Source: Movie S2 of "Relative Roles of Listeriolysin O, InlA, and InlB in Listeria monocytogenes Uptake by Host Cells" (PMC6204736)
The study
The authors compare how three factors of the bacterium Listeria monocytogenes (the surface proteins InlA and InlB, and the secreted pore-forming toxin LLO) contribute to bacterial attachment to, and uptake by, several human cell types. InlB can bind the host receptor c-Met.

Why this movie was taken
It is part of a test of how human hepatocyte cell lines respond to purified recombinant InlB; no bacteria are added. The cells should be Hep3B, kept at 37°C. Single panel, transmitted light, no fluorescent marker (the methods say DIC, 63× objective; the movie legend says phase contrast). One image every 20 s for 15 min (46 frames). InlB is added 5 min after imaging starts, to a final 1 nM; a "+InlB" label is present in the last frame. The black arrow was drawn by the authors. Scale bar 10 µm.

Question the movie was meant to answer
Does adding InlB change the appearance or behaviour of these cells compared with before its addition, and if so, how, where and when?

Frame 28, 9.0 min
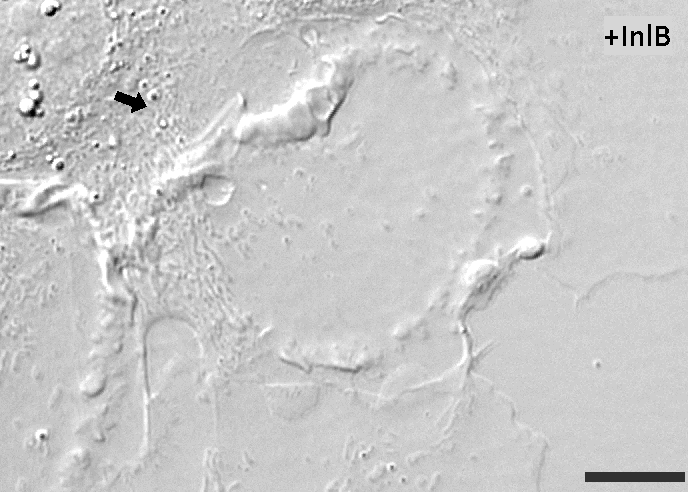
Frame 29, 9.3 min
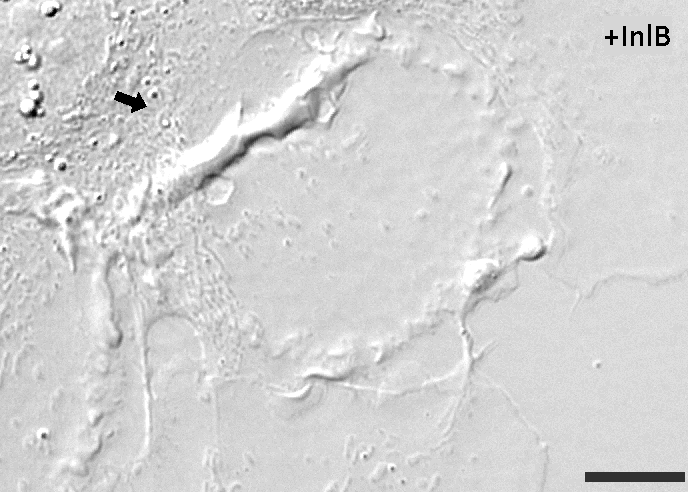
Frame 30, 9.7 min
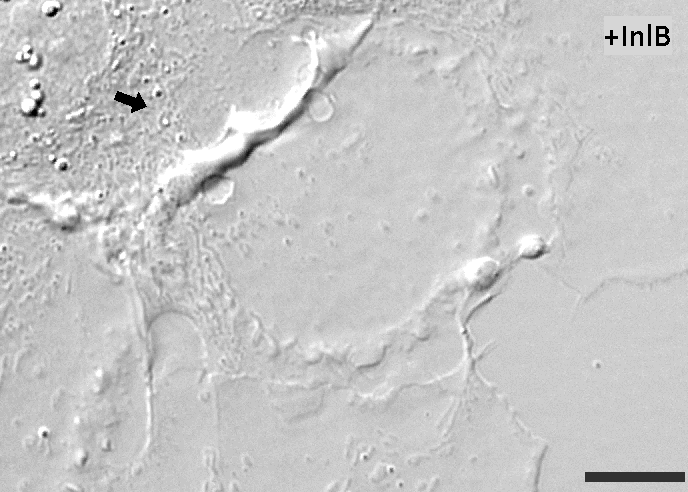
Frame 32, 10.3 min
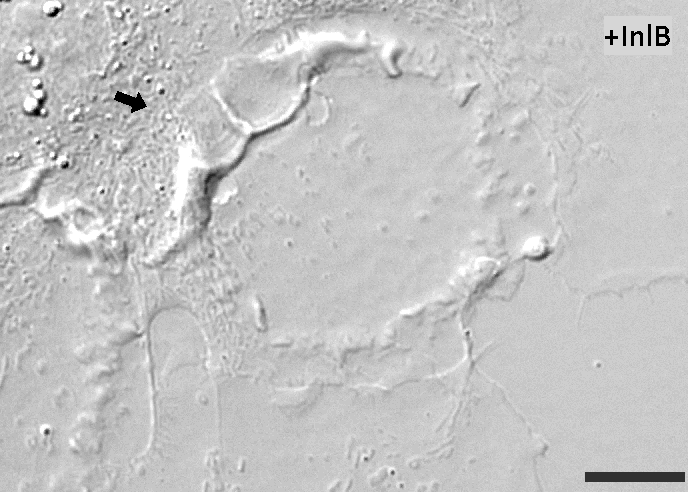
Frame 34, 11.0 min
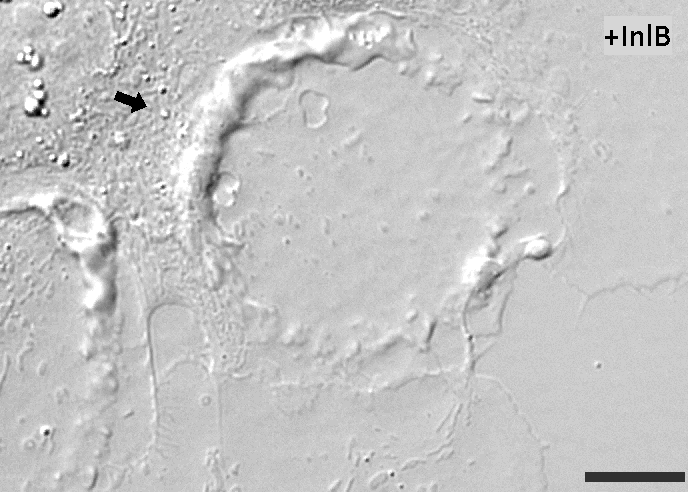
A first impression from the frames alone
The dorsal ring is assembled from separate folds and contracts mostly from one side. Seen: a tall wall on the arrow side and low beaded folds elsewhere form a broken ring from about 9 min. They link at 14.3–15.0 min while the enclosed smooth area shrinks. The wall and far-margin side move inward most, whereas the basal side near the two-lobed fold shifts little. Known: circular dorsal ruffles form after growth factor stimulation in other cells. Inference: ring closure may come from segments recruited around an organelle-poor domain, with the basal side pinned near its adhesions. A ring as a late product of local ruffles, after InlB alone, deserves a dedicated test.

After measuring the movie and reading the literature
A broken membrane ring closes after InlB
In one cell, after a Listeria surface protein was added, folds arising at different places spread into a nearly complete ring, and one tall side of it first swept outward and then turned back so that the enclosed patch shrank in the last two minutes.

The main tests of cause could not be run: there is one ring in one cell, no actin or PIP3 marker, no inhibitor, no buffer-only movie and no second Hep3B movie. The one-sided contraction, as worded for frames 27-46, came out against the finding.

What is seen is this. A thin, organelle-poor part of one cell, probably Hep3B, raises folds at several places after InlB: at the lower margin, at the upper margin and, separately, as an arc in the middle of the lamella at 6.3-7.0 min. Small margin folds were already present before InlB. Outline coverage above the pre-InlB level goes from under 6% to 56% at frame 27, 81% at frame 34 and 96% at frame 46, with dips between. Late smooth arcs extend from both ends of the wall. The ring is not uniformly closed even at the end.

The wall does not simply move in. It travels about 7 µm outward over frames 27-34, hovers near the organelle-rich zone and returns in the last minute. Over frames 27-46 the bottom, lower-left and far-upper-right folds each move in about 4 µm, more than the wall's middle (0-3 µm) and nearly as much as its upper end (4.6 µm). Only frames 42-46 are one-sided: wall and top move in 4-6 µm, the bottom hardly moves, and the right sector moves slightly out. Area falls from 615 to 534 µm² over frames 28-40 and to 309 µm² by frame 46 on hand outlines; the automatic area agrees in trend but is noisy. Drift of about 1 µm and mild defocus do not explain this, though a leaning wall may exaggerate the last frames.

The pattern fits circular dorsal ruffles. Opened papers describe fronts that avoid the nucleus, reverse at boundaries, fuse and close without a contractile element, and large disconnected rings in Hep3B, not HepG2 or Huh7, after EGF or insulin. The other three movies show edge ruffles and no ring. Two points sit badly with the published fronts: the return is faster than the outward travel here, and induced rings are said typically to lack expansion. Adhesion pinning is untested, and most of the basal side moves.

The source paper reports only 'dynamic membrane ruffles'; Fig. 4 and the supplement add no ring measurement. What is left as new is a new ligand for a known structure and, in one cell, an expansion phase on one side. That is a lead only.

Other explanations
1) Independent ruffles lining up around a thin domain and merging, with no common front. Seen in favour: distinct birthplaces and times, margin folds present before InlB. Against: coherent outline by 11 min and smooth arcs extending from the wall. About 20%.
2) A continuous low ring from the start that DIC, whose contrast is directional, does not show. Against: coverage rises from under 6% to 96% and the arc starts far inside the later outline. Untestable without a marker. About 15%, not exclusive of the best explanation.
3) The tall wall leaning over, or focus change, mimicking contraction. For: one focal plane, mild sharpness loss in frames 42-46. Against: two further smooth arcs appear at the same time and ground behind the wall is vacated. About 10% for the whole effect; a partial contribution to the last-frame area is more likely.
4) Basal pinning by adhesions (first reader). Only the sector beside the two-lobed fold is static, and that fold is the drift reference; the rest of the basal side moved in 2-4 µm over frames 27-46. No adhesion marker. About 10%.
5) Fluid addition or spontaneous CDR rather than InlB. No buffer movie; Hep3B rarely make CDRs unstimulated (PMC9264614). About 5-10%.

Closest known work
Nearest: PMC9264614 (opened): Hep3B, but not Huh7 or HepG2, form large CDRs after EGF or insulin, 'rounded but disconnected at several locations' in SEM; rare CDRs unstimulated. Same: cell line, large broken rings. Differs: EGF or insulin rather than InlB; passages read show fixed or SEM images, no tracking of segments.
PMC4289068 (opened): fibroblast CDRs grow from points, become asymmetric at nucleus or edge, reverse and close, or split into arcs; colliding CDRs fuse. Same: outward then inward, asymmetry, merging. Differs: fibroblasts in serum, rings from the start.
PMC5481797 (opened): bistable fronts, reversal, pinning, fusion; says growth-factor-induced CDRs typically lack a pronounced expansion phase.
PMC8355319 (opened): ruffle collisions form macropinosomes; large CDRs after CSF-1 in macrophages.
PMC11507850 (review, opened): HGF induces CDRs via Gab1-N-WASP.
Left as new: a CDR-like ring after InlB in one presumed Hep3B cell, with one side showing a clear expansion phase. No direct InlB/CDR paper among the titles and abstracts found.

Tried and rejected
Phase correlation and template tracking of the thin line at right: too weak (scores under 0.6) for drift, replaced by the fold and droplets. The small speck did not follow the cell and may be camera dirt. Interior marks could not be tracked reliably, so flow of the enclosed area was not measured. A simple coverage threshold was confounded by organelles (0.64-0.69 already before InlB) and replaced by excess over each bin's own pre-InlB level (a check was a failed script). Rejected: 'contracts mostly from one side' over frames 27-46. Kept only for frames 42-46: 'basal side shifts little'. Not run: the same coverage measure on the other movies, which have no comparable thin lamella; they were judged by eye.

